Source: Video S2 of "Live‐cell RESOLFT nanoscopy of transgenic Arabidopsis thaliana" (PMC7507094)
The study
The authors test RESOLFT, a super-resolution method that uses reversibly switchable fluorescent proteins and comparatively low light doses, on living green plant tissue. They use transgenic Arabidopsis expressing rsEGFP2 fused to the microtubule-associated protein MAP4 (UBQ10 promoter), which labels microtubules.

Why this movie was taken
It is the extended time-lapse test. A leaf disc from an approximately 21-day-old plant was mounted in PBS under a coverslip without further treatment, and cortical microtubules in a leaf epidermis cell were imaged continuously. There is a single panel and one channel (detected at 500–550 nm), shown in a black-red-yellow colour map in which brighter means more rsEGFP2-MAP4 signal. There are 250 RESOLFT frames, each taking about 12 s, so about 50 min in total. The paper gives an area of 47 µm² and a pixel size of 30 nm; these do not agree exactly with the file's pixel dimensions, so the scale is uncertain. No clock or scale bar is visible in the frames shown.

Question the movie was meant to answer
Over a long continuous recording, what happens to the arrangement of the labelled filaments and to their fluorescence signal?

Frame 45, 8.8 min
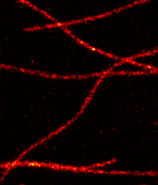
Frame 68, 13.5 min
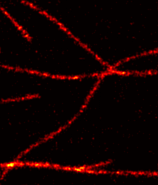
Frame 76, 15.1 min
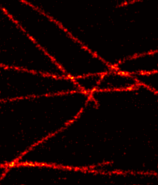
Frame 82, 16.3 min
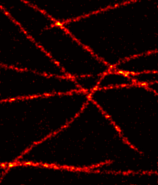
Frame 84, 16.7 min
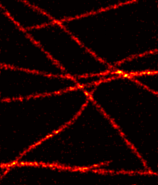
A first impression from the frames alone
The only rescue happens close to a former crossover. Seen: at 8.8 min the uppermost tract crosses the oblique microtubule. That tract is gone by 9.2 min. When the oblique microtubule shrinks, its end stops at about 11.2-11.4 min within roughly 0.1-0.3 µm of the vanished crossover (my estimate from the sheets) and regrows from there. It was also the slowest resolved shrinkage, about 9 µm/min. Known: work on purified microtubules and in animal cells links crossovers and damaged lattice to repair by fresh GTP-tubulin, and repaired sites can act as rescue sites. Inference: an old crossover may have left a rescue-competent patch that outlasted the crossing polymer by about 2 min. The doubled stretch seen on this microtubule at 9.4-10.6 min also ended near here, so a CLASP or MAP deposit left by the lost bundle partner is a second candidate. This is one event, and other shrinking ends passed crossovers without rescue.

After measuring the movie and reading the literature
Shrinking microtubule regrows past an old crossing
One shrinking plant microtubule stopped and regrew about 0.4 to 0.7 µm beyond a vanished crossing, while ends passed three other vanished crossings without regrowing, so this single event is no good evidence that a crossing leaves a mark.

Cause cannot be tested here: there is one rescue, and no marker of repaired lattice or CLASP. The tests that could be run went against the claim.

Microtubules switch between growth and shrinkage; a rescue is the switch back to growth. The first reader saw one in this leaf cell and proposed that a vanished crossover had left a stabilised patch.

The rescue is real, in 1 of 4 tracked shrinkages. In a still field the tip retreats from 73 to 35 to 29 px along its path in frames 56-58, then advances to 34 and 48. The stub stays visible with the signal of one microtubule, so replacement by a second is unlikely, though frame 56 has an unexplained bright segment.

The position fits less well than stated. Pixels are 40 nm (Table S1). The crossover was at 40.4 px; the end was 0.22 µm past it at frame 57 and turned at least 0.44 µm past, perhaps 0.66 µm given 12 s sampling (inference). About 15-25% of the path lies that close to this crossover and about half to some crossover.

Other crossings are the sharper test. I identified four passages of former crossings; one, this one, was followed by rescue nearby. Another, of similar age (about 2.8 min after its tract left), was passed at frames 144-145 without rescue; two more gave none. Eight passages of crossings still present gave no rescue, including this same microtubule at nearly the same place at frames 102-103. Two further shrinkages in Video S3 also passed crossings.

Some results favour the reader. Shrinkage was the slowest of six resolved intervals, 7.7 against 13-20 µm/min, although a pause between frames would look the same. Video S1 has a rescue at most about 0.7 µm from a branch point, but that contact is present, not past. A bundle partner lay along this microtubule in frames 48-54 and reached within 0-0.16 µm of the turn; its end wandered, and no deposit is visible.

The source paper uses the film for bleaching and shows frames 1, 100 and 250; Fig S4 shows another recording. Rescue at repaired sites and MAP65-promoted rescue are already described. I conclude that this one event is most likely an ordinary rescue. Memory of a lost contact is untested, and would need many rescues, faster frames and a repair or CLASP marker.

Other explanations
1) GTP-tubulin repair patch at the old crossover, about 5%. For: tubulin incorporation at crossovers is reported in animal cells (review); this crossover lasted minutes; shrinkage was slow here. Against: the turn is off-site; a former crossing of similar age (2.8 min) was passed without rescue; 8 of 8 present crossings gave none. No marker.
2) Protein or lattice change left by the lost bundle partner, about 12%. For: partner end peaked at 25.5 px, 0-0.16 µm from the turn, and was lost one frame before shrinkage was seen; MAP65 bundling raises rescue in vitro. Against: its end wandered over 15 px, so a match is easy; n=1; no marker.
3) A second microtubule on the same track replaced the first, about 5%. Against: stub present in every frame with single-like signal (610 at frame 57, 465 at 58; a pair would be about 1,000-1,200). For: frame 56 is unexpectedly bright at 30-70 px, so not fully excluded.
4) Imaging artefact, under 3%: drift negligible, neighbours unchanged.
5) MAP4 over-expression or light altering rescue could act with any of these; not testable here.

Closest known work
Nearest opened: PMC10095862 (passages read), a review citing tubulin incorporation at crossovers in PtK2 cells (Aumeier 2016) and repaired sites acting as rescue spots (Vemu 2018), and saying plant cells remain to be studied. Same idea; what I read does not describe a mark outlasting the crossing polymer. That persistence is all that would be new, and this film does not support it.
PMC3578873 (passages read): plant MAP65-1/4 raise rescue in bundles in vitro; partner still present.
PMC4715342 (passages read): Arabidopsis leaf and cotyledon cortical microtubules, crossovers and catastrophe; not rescue position.
PMC7280784 (passages read; abstract): CLASP lattice repair in vitro, GTP islands promote rescue.
PMC3260198, PMC13229199: search entries only, GTP islands and rescue in vitro.
PMC5045721 (Aumeier 2016): tried, not available. de Forges 2016 known only through the review.

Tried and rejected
Drift (negligible). Replacement by a second microtubule tested by signal per length: stub is single, except the unexplained bright frame 56. Tip fits after frame 61 unreliable because the regrown tip leaves the old path. Kymographs on 12 hand-chosen tracks show no other clear rescue; this is not a complete census, so 'the only rescue' is not established. First automatic tip finder failed on crossing-rich tracks; re-tracked by masking the remaining filaments, which raised the upper comparison speed from 18 to 20 µm/min. Former-crossing passages were identified by eye from frames with tracked tips, and some may be missed. Video S1 repeats each acquisition about 8 times.

